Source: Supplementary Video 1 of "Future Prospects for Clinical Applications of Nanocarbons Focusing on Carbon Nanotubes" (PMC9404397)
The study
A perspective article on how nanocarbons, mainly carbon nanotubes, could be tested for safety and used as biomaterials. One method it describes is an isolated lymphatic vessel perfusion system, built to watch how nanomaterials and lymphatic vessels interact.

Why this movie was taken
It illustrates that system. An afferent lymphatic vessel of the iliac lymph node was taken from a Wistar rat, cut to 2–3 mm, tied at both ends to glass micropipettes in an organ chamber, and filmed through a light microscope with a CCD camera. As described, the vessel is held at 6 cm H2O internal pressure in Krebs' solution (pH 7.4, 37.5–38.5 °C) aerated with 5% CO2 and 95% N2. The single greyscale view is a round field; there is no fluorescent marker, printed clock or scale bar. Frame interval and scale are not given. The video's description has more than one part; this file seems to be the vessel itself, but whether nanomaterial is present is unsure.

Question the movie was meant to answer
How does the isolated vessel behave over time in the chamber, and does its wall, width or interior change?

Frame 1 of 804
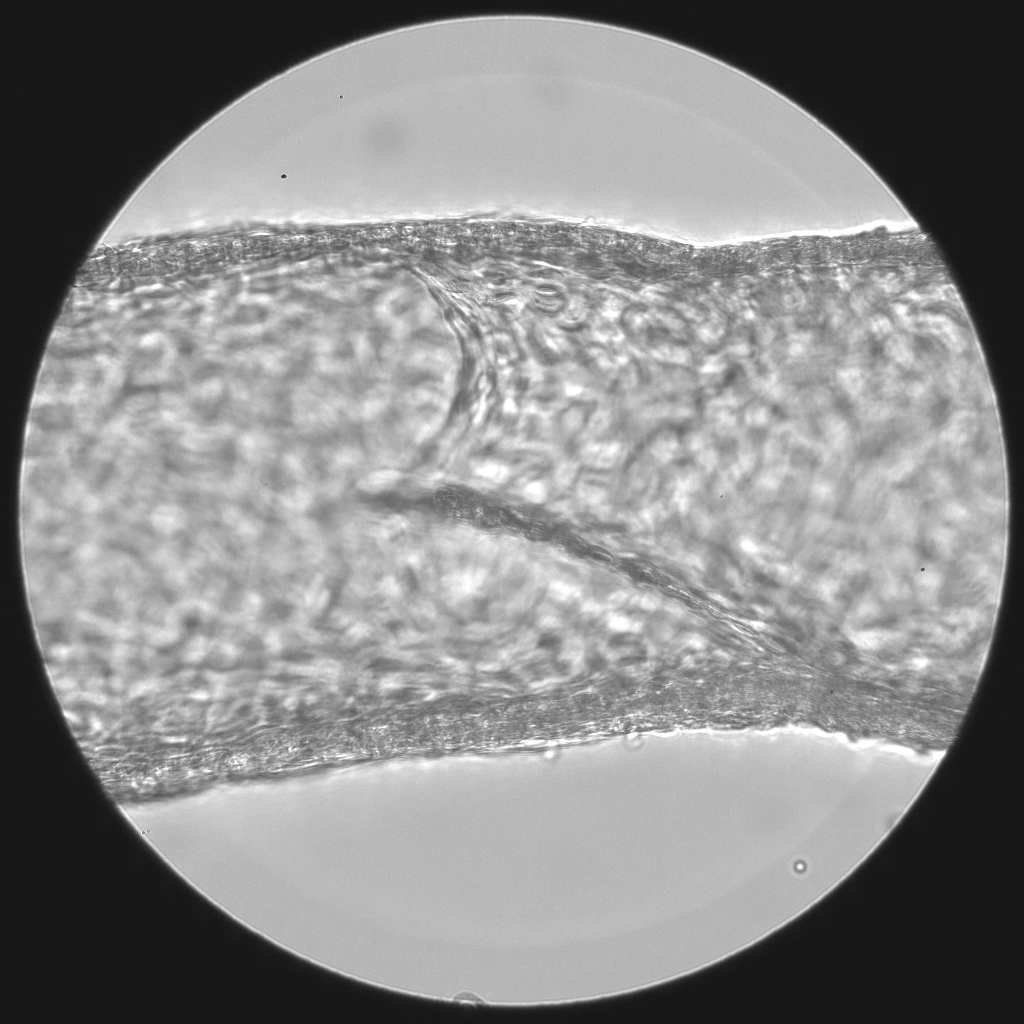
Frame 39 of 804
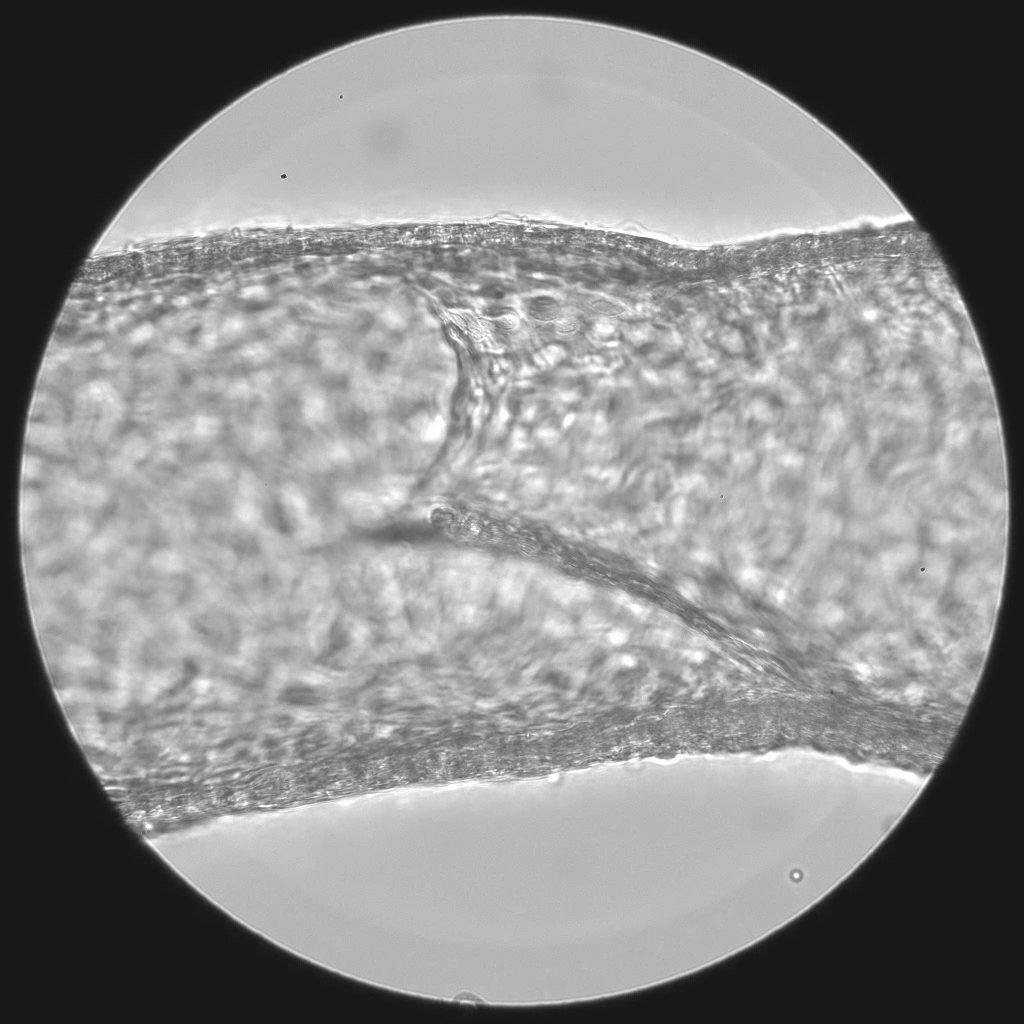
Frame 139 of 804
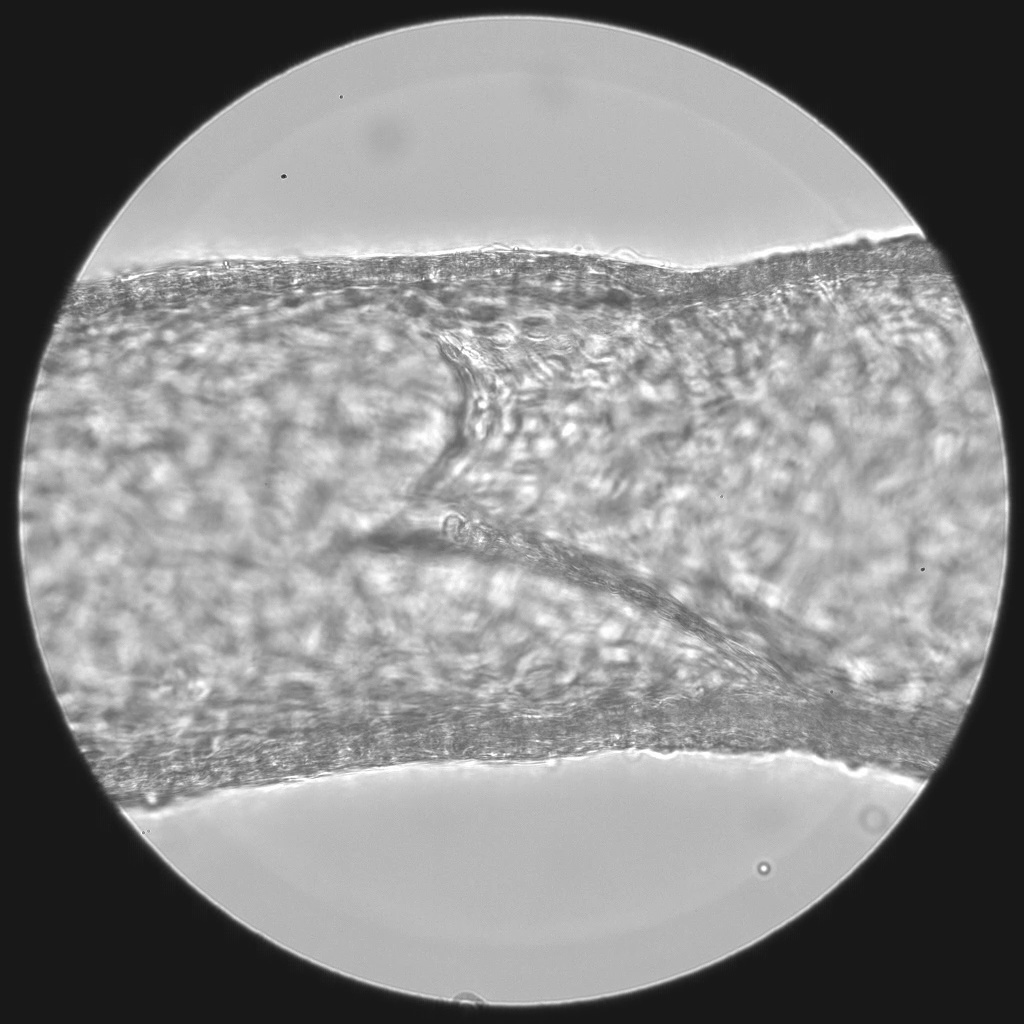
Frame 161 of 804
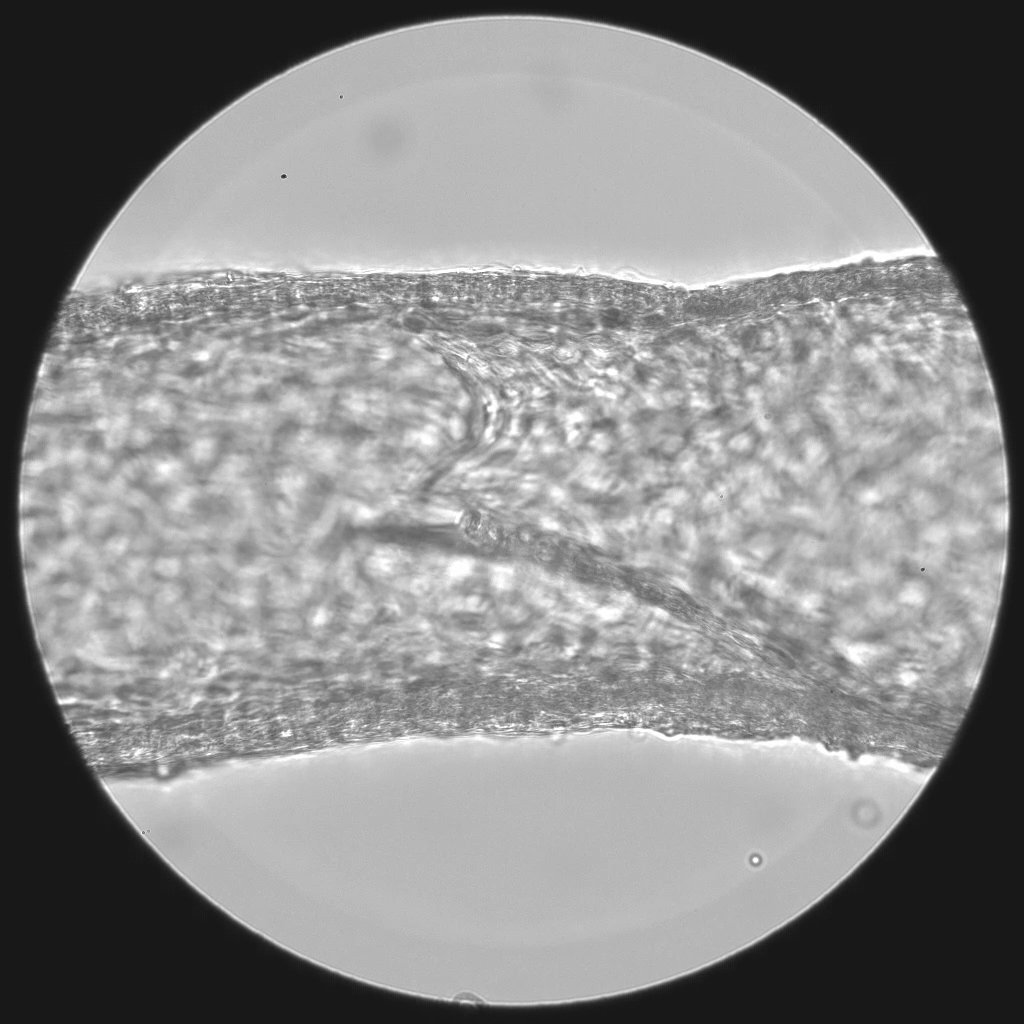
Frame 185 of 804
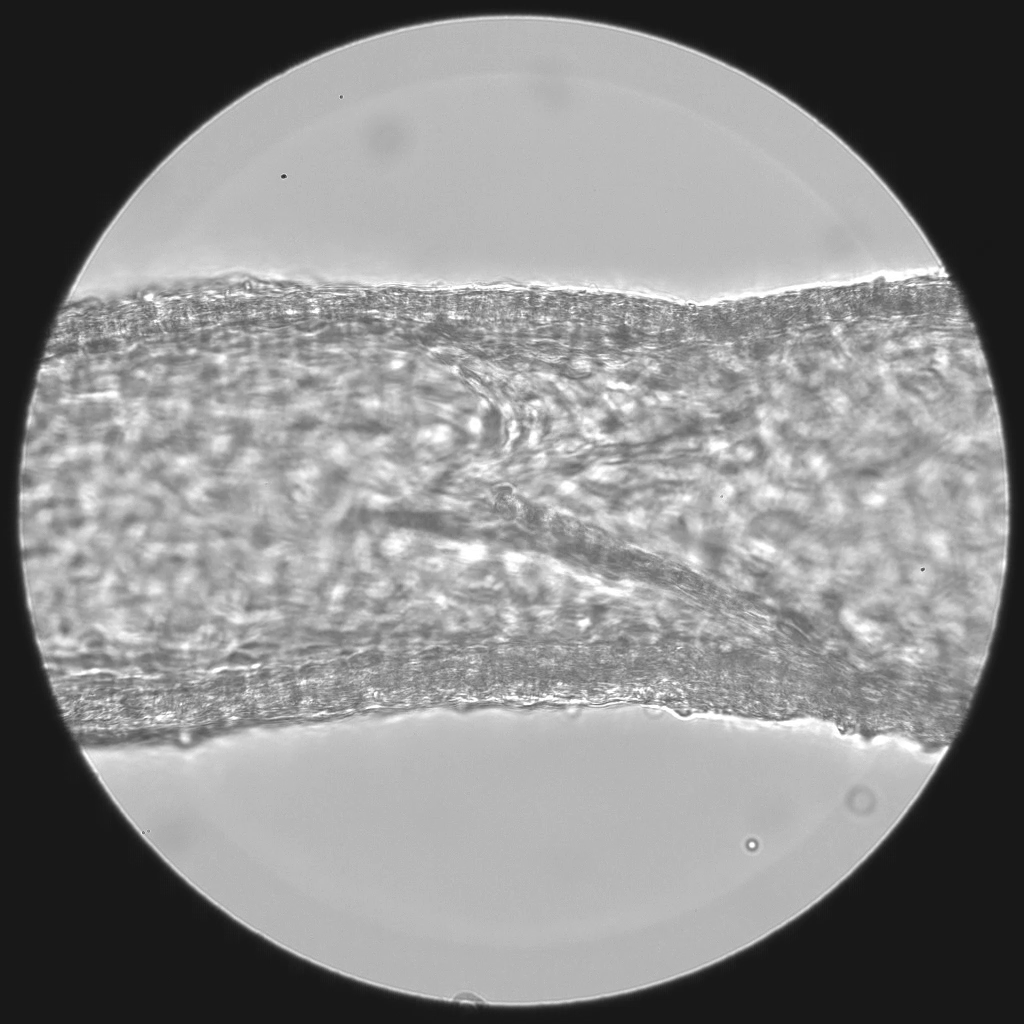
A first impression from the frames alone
Bath particles show two surges per beat toward the sinus side, with net drift along the vessel. Two particles outside the vessel act as accidental flow tracers. They move toward and away from the lower wall with each beat, so the vessel's motion stirs the bath. Along the vessel they move in steps, not steadily. One surge toward the sinus side comes at contraction onset (about 115-139, 459-482) and a larger one during refilling (about 298-344, 619-665). They nearly stall, and briefly stop, late in the second contraction (about 505-573). By eye from the sheets, the nearer-focus particle advances about 12% of the field diameter per beat and the second about 7%. The timing fits the left-right delay: fluid is drawn toward the sinus side when it narrows first, then pushed that way when the far segment re-widens late. A travelling wall wave can drive net streaming where a uniform squeeze would not. Steady superfusion with beat-driven motion added could look the same, so only the pulsing is secure. The exterior fluid may thus carry an independent readout of wave direction that the notes ignored.

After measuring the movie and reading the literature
Bath flow and beating jostle specks beside vessel
Specks floating beside a beating lymph vessel really do move in steps that repeat with each beat, but their net drift looks mostly like a steady bath current with stirring from the beat added, and it gives no reliable sign of which way the contraction travels.

The deciding tests are missing: the bath pump was never stopped, contractions never blocked, and no quiet vessel is shown. What follows concerns one vessel, 2.4 beats and three specks.

The observation is real. The vessel beats every 340 movie frames, and specks in the bath move with it. Two drift left by about 120 and 79 pixels per beat, 12% and 8% of the field. The fully tracked speck surges at contraction onset and harder during refilling in 2 of 2 beats, and its pattern recurs one beat later (r=0.91). In the second contraction 3 of 3 specks briefly move backwards, by 4, 5 and about 14 pixels. In the first, the only usable speck merely slowed.

The proposed meaning is not supported. If a travelling contraction dragged the fluid along, drift should depend on wall movement. When mean diameter is momentarily unchanging, the specks still drift left in 8 of 8 usable windows. For the first speck this covers 90-121 of 120 pixels per beat when dilated. For the second it covers less: about 60 of 79 pixels with the strictest stillness threshold and only 40 with looser ones. So part of its drift is unexplained, and a small wave-driven share remains possible. A simple wall-movement fit explains under half the speed variation, and improves when shifted by 80 frames, so the mechanism of the steps is inferred, not shown.

The wave itself is real: narrowing crosses 700 pixels from left to right in 24-30 frames in 2 of 2 beats, but 3 of 3 specks drift the other way. In the second movie narrowing is nearly simultaneous (2-5 frames in 3 of 3 beats), yet 2 of 2 specks drift right, and the one followed longest neither stalls nor reverses. That is not an equal-wave control, but it shows drift without a clear wave.

Figure 8a offers an ordinary source: bath solution enters at right and leaves at left, and the legend says the outside is perfused. The second movie's rightward drift contradicts that direction, so recirculation, convection or a changed pump setting stays open. I hold a background current at 78% and the pump specifically at about 60%.

Neither text, supplement nor figures report bath specks. The nearest opened paper simulates fluid around pulsating brain arteries and likewise assigns oscillation to the wall and net drift to a steady pressure difference (PMC7308311). What is left as new is only the setting: stray specks beside one isolated lymphatic vessel.

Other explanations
1. Travelling-wave streaming sets net drift (reader's idea): about 7% as main cause; a minor share is not excluded. For: a left-to-right narrowing wave is real, 24-30 frames over 700 px in 2 of 2 beats (r 0.91-0.98), and B's drift is not fully covered by its still-wall speed. Against: 3 of 3 main-movie particles drift opposite to the wave; drift continues when mean diameter is not changing. In Video 2 the delay is only 2-5 frames over 700 px in 3 of 3 beats (r 0.42-0.60), nearly synchronous, yet drift is rightward and faster per frame. Video 2 is therefore not a same-wave control: it shows drift without a clear wave, not drift reversed under an equal wave. Inference: about 25 px/frame wave speed, 8,500-10,500 px wavelength and 70 px wall amplitude give roughly 0.03 px/frame unconfined, about a tenth of the drift, along the wave. Confinement could change this.
2. Left-right delay produces the steps: about 20%. Difference in diameter rate alone explains under 1% of A's speed; separate left and right rates explain 43%. The 80-frame-shift result leaves timing-dependent effects open.
3. Pulsatile pump makes the steps: about 10%. For: no pump record. Against: beat-period repetition, joint reversal of 3 of 3 particles in one beat, transverse motion with the wall. A near-matching pump period over 2.4 beats cannot be excluded.
4. Depth change in a sheared current: likely contributes; particles change focus and A's plateau speed varies from -0.27 to -0.36.
5. Stage drift or editing: under 2%; fixed marks stay put.

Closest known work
Nearest: PMC7308311 (passages opened): simulations of fluid around pulsating brain arteries; wall motion drives oscillation while a small steady pressure difference accounts for net drift. Same split of current and pulsing; differs in vessel, confinement and being a model.
PMC6242982 (passages opened): beads tracked outside pulsating mouse arteries show net flow plus beat-locked pulsing, attributed to wall pumping. Same kind of signal; narrow anatomical space, thousands of beads.
PMC7979157 (passages opened): such bulk flow is not an injection artefact. Same question about an external driver, opposite answer, in vivo.
PMC8357335 (passages opened): particle velocimetry inside isolated rat lymphatic vessels; passages read do not treat bath motion.
PMC12148206 (abstract only): contraction waves along lymphatic vessels; not about outside fluid.
Left as new: only that three stray particles show this beside an isolated lymphatic vessel in an open, perfused chamber. Searches found nothing closer; they match titles and abstracts only.

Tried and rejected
The first particle tracker locked onto fixed or wall features; replaced by background-subtracted tracking checked by overlay. B before about frame 321 discarded. First diameter trace jumped at x=650 and 750; replaced by continuous edge tracking. My first plateau windows still had the left side narrowing at 0.5-0.8 px/frame; replaced by zero-change moments and wall-rate thresholds, which weaken the case for B. My first reading of Video 2 as a control with a similar wave is withdrawn: its wave is nearly absent. Unsigned diameter rates explained less (R2 0.35) than signed ones (0.43); shifting signed rates 80 frames gave 0.64, against the instantaneous linear model. A third, lower-side trace in Video 2 was too faint and short to use.

